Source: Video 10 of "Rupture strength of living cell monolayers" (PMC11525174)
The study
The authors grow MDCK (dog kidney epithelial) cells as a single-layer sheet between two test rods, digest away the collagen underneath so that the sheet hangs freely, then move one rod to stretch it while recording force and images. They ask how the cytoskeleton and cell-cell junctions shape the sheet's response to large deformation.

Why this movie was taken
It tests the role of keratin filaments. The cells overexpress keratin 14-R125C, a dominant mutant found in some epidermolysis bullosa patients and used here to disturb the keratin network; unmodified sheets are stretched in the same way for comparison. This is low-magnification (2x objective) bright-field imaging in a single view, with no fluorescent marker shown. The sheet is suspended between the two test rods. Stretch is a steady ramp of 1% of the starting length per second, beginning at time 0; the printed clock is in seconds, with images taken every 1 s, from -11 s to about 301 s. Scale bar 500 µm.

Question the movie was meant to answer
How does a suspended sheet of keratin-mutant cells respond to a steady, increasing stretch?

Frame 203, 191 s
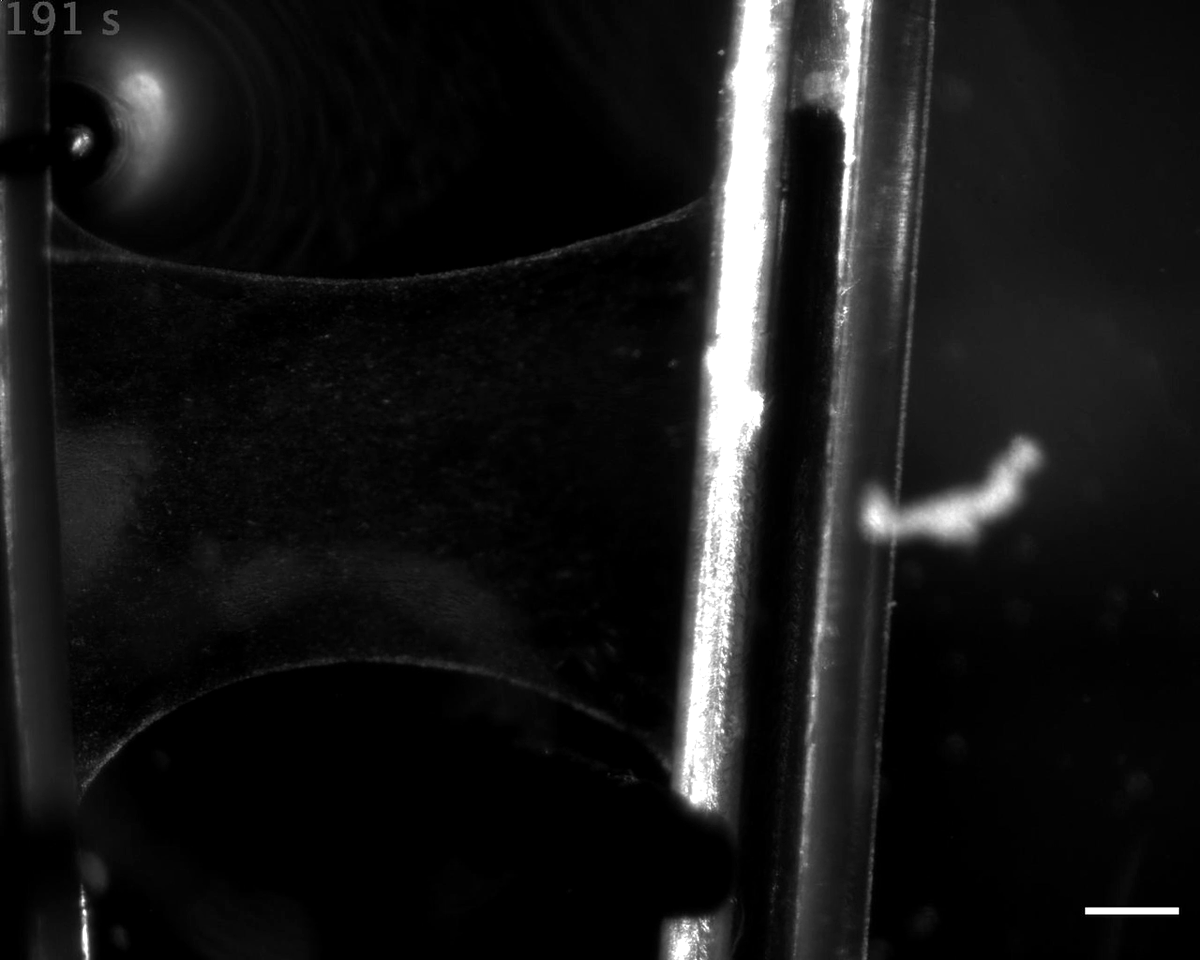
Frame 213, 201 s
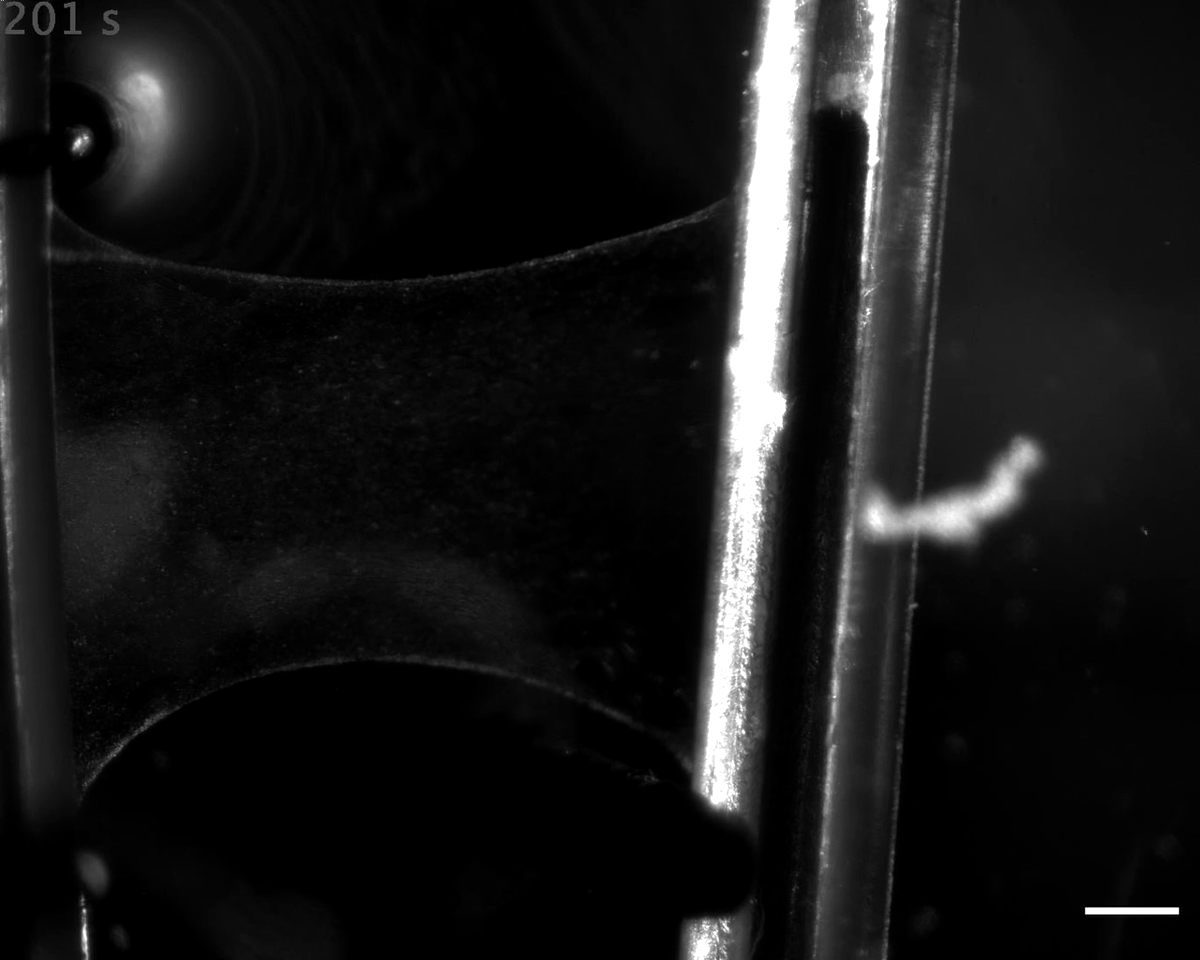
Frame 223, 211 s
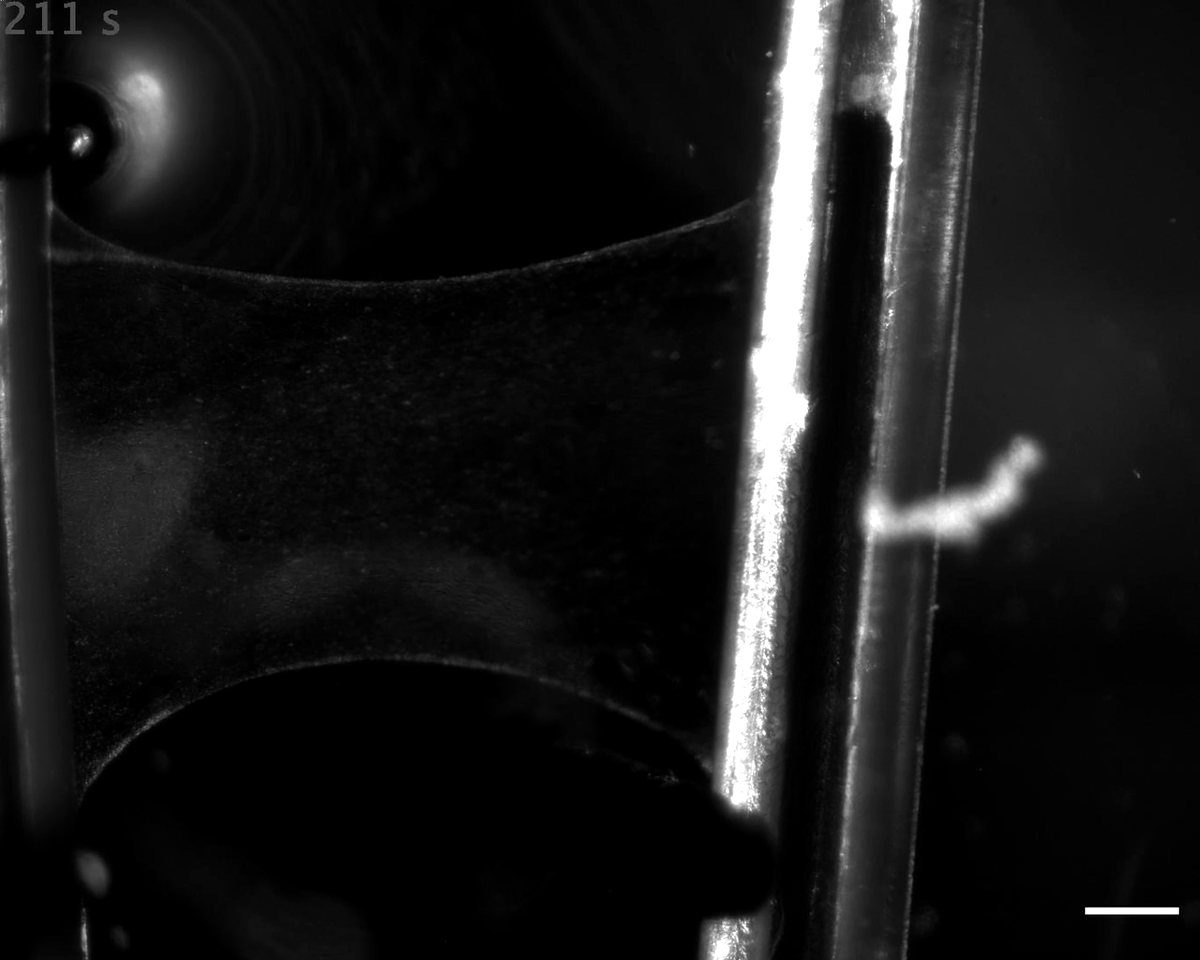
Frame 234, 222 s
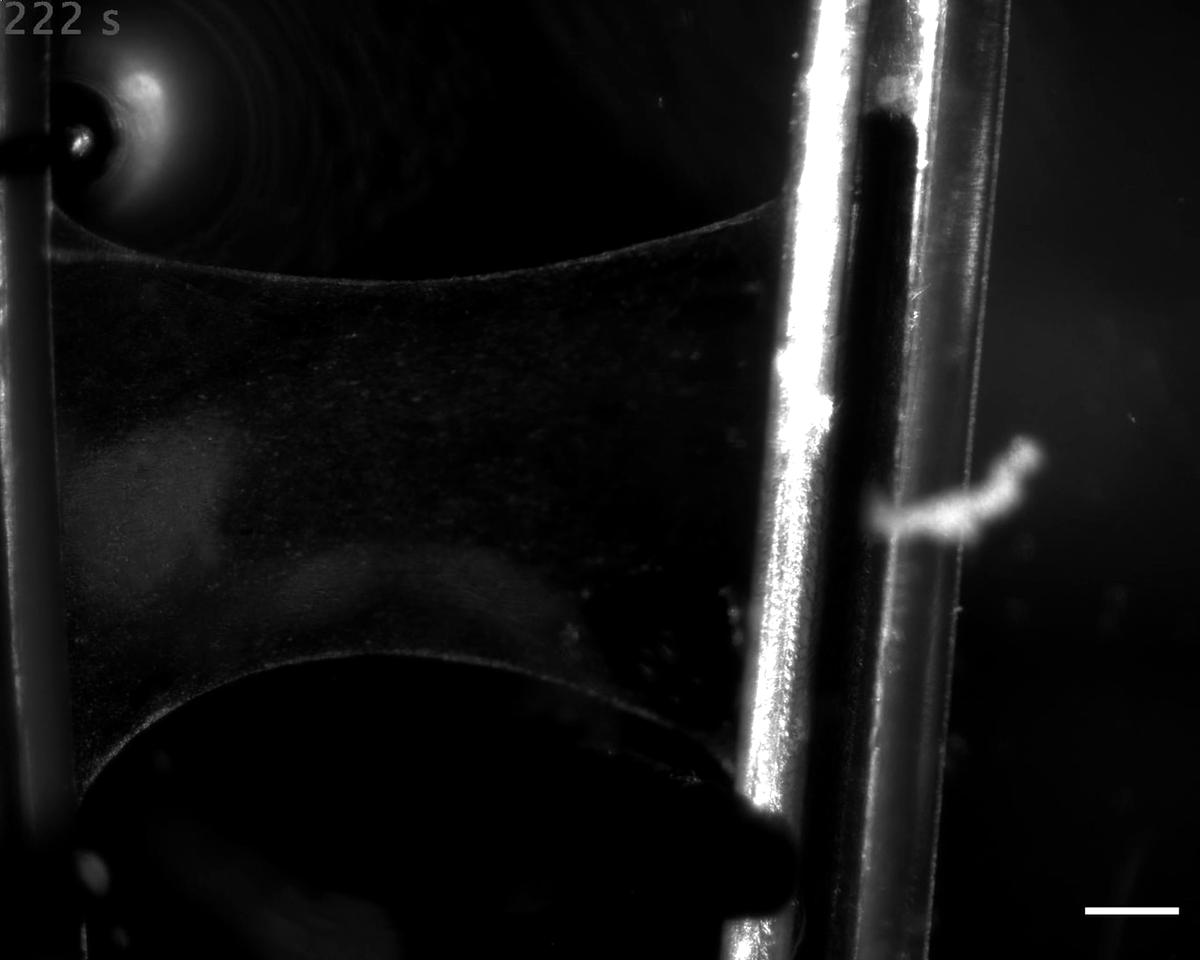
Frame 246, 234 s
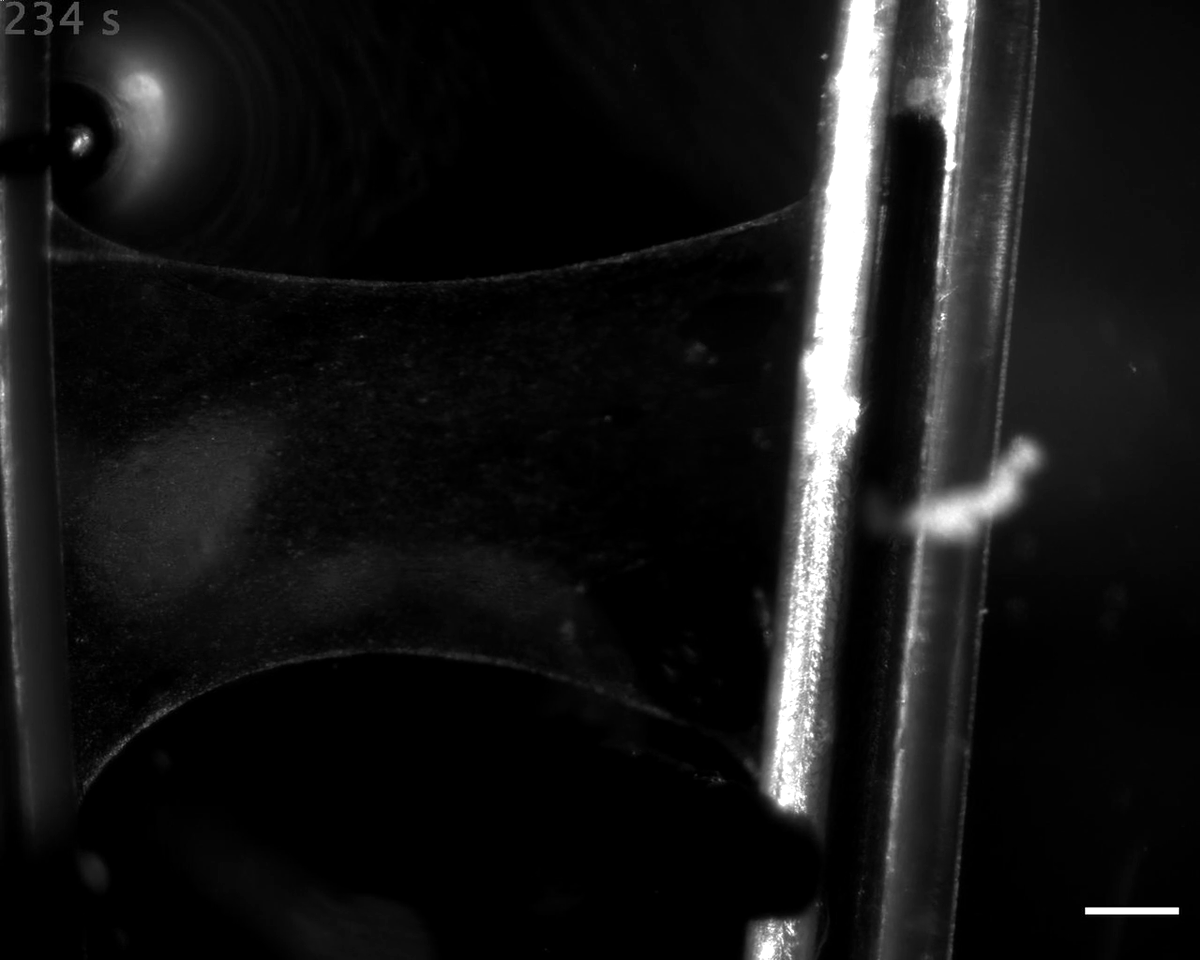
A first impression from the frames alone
Bright specks visible at least 40 s earlier lie where the second hole's bright border later forms. Seen: a small pair of scattering specks stands a short distance from the moving rod from about 185 s to 229 s. At 234 s the sudden bright cluster lies at the same height across the sheet, within roughly 0.1 mm along the stretch axis. It then becomes part of the torn border. Another faint speck lies slightly lower, near where the middle hole opens at 240-241 s. Inference: failure may start at pre-existing defects, such as extruding, dying or rounded cells or local multilayers, and not at random points in an evenly loaded tissue. If so, rupture strain would report defect statistics as well as keratin strength. The match is approximate at this magnification, and with several specks present it could be chance.

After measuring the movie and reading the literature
Old specks border the tear; cause untested
Bright specks that were in the cell sheet long before it tore ended up on the rims of two of three holes, but the one hole they were said to mark spread towards them from a neighbouring dark patch, so nothing shows that they started it.

The claim needs holes to start at bright specks more often than chance. That test cannot be done here: there is one keratin-mutant sheet, three linked holes and no marker for dying cells or membranes. In the chance test that could be run, a random point near the rod falls within 25 px of a comparable speck 17-30% of the time.

The specks themselves are real. A pair by the moving rod is visible before the stretch, keeps a slowly drifting fractional position between the rods over some 160 frames as two separate spots, and retracts with the torn border. It belongs to the sheet. A second, double spot is tracked to at least frame 152 and ends on the middle hole's rim. Old specks thus border 2 of 3 holes, which favours the first reader; bright rim spots on the first hole are new.

Bordering is not starting. In frames 243-246 a separate spot about 130 um above the pair becomes a bright knob and lands on the left speck, while the right speck stays put; box brightness rises from 736 to 4037. This resembles a snapped strand recoiling, which is inference. The strip that darkens then adjoins a dark patch already visible at 73 s. The boundary therefore advanced towards the pair and stopped there until about frame 257.

Whether that patch was thin tissue or an actual hole is untested. Its height across the sheet stayed near 30 px until frame 243, then reached 36, so steady opening is not supported. Low texture is no proof, since intact sheet elsewhere reads similarly, and light shifts in that corner early on. A second dark patch more than doubled in area yet was still intact beside the passing tear at frame 274: 1 of 2 followed patches tore.

Of four other movies, only the non-silencing control gives a bulk hole at single-frame steps. A dark spot appeared there 14-17 s before the tear; the bright speck nearby was drifting debris and tests nothing. The desmoplakin-knockdown sheet tore at an edge.

The paper sorts first cracks into edge and bulk; its figures examined show no precursors. The nearest other paper opened describes contractile holes in a muscle-cell sheet, with strained cells covering the early hole and then tearing off. What is left is modest: specks are probably bystanders (about 60%), causal specks remain possible (about 20%), and dye exclusion with a membrane label would decide when a dark patch becomes a hole.

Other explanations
A. Specks (dying or rounded cells, multilayers) weaken the sheet beside them and so cause the hole. For: old specks at 2 of 3 rims, about 130 um proximity. Against: the upper hole spreads towards the pair, many specks never tear, proximity within chance. About 20%.
B. Specks are debris in the medium. Against: tracking with the sheet and retraction with the rim. It is true of the NS speck. About 3% here.
C. The dark patch is a shading effect and the hole was born at f244. For: background shifts before f90, constant height until f243, no proof of opening. Against: it travels and lengthens with the sheet and is continuous with the hole. About 15%.
D. Pre-existing dark flaws in general start tears. Seen before the hole in 1 of 3 K14 holes clearly (upper), faintly in the middle one, undecidable in the first, and 1 of 1 NS bulk hole. Against: of two followed dark patches in the K14 sheet only one tore; the other grew to roughly 22 x 22 px in the central mask (158 to 365 px), more than doubling, and was still separate from the tear edge at f274. The main account uses one such flaw but does not generalise.

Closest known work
PMC11525174 (opened, passages and figures): same experiment; sorts first cracks as edge or bulk, no precursors traced. PMC10008632 (opened, passages): a hole forms in an adherent smooth-muscle sheet under its own contraction, presumably where cell density is locally raised; highly strained cells partly cover the early hole, then tear off and the edge retracts; modelled as brittle viscoelastic fracture. Same: local heterogeneity suggested as origin, covered hole, strand recoil. Differs: substrate, multilayer, no applied stretch, hours not seconds. PMC13469578 (abstract only, not opened): MDCK holes from local stresses. Left as new: only the single-sheet description of old specks on the rims and a dark patch before one hole. Seven searches, titles and abstracts only.

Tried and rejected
Debris origin of the pair rejected by tracking. My first reading, a perforation widening steadily for over two minutes, was withdrawn: height did not grow before f244 and low texture also occurs in intact sheet. My first statement that the lower match fails outright was narrowed after the near-rod double spot was tracked. Use of the NS speck as a counterexample withdrawn: it is drifting debris. Random-point test not significant without post-hoc threshold. Origin of the first hole (f223-228) undecidable: area already dark, overlain by blobs that keep station with the rod.

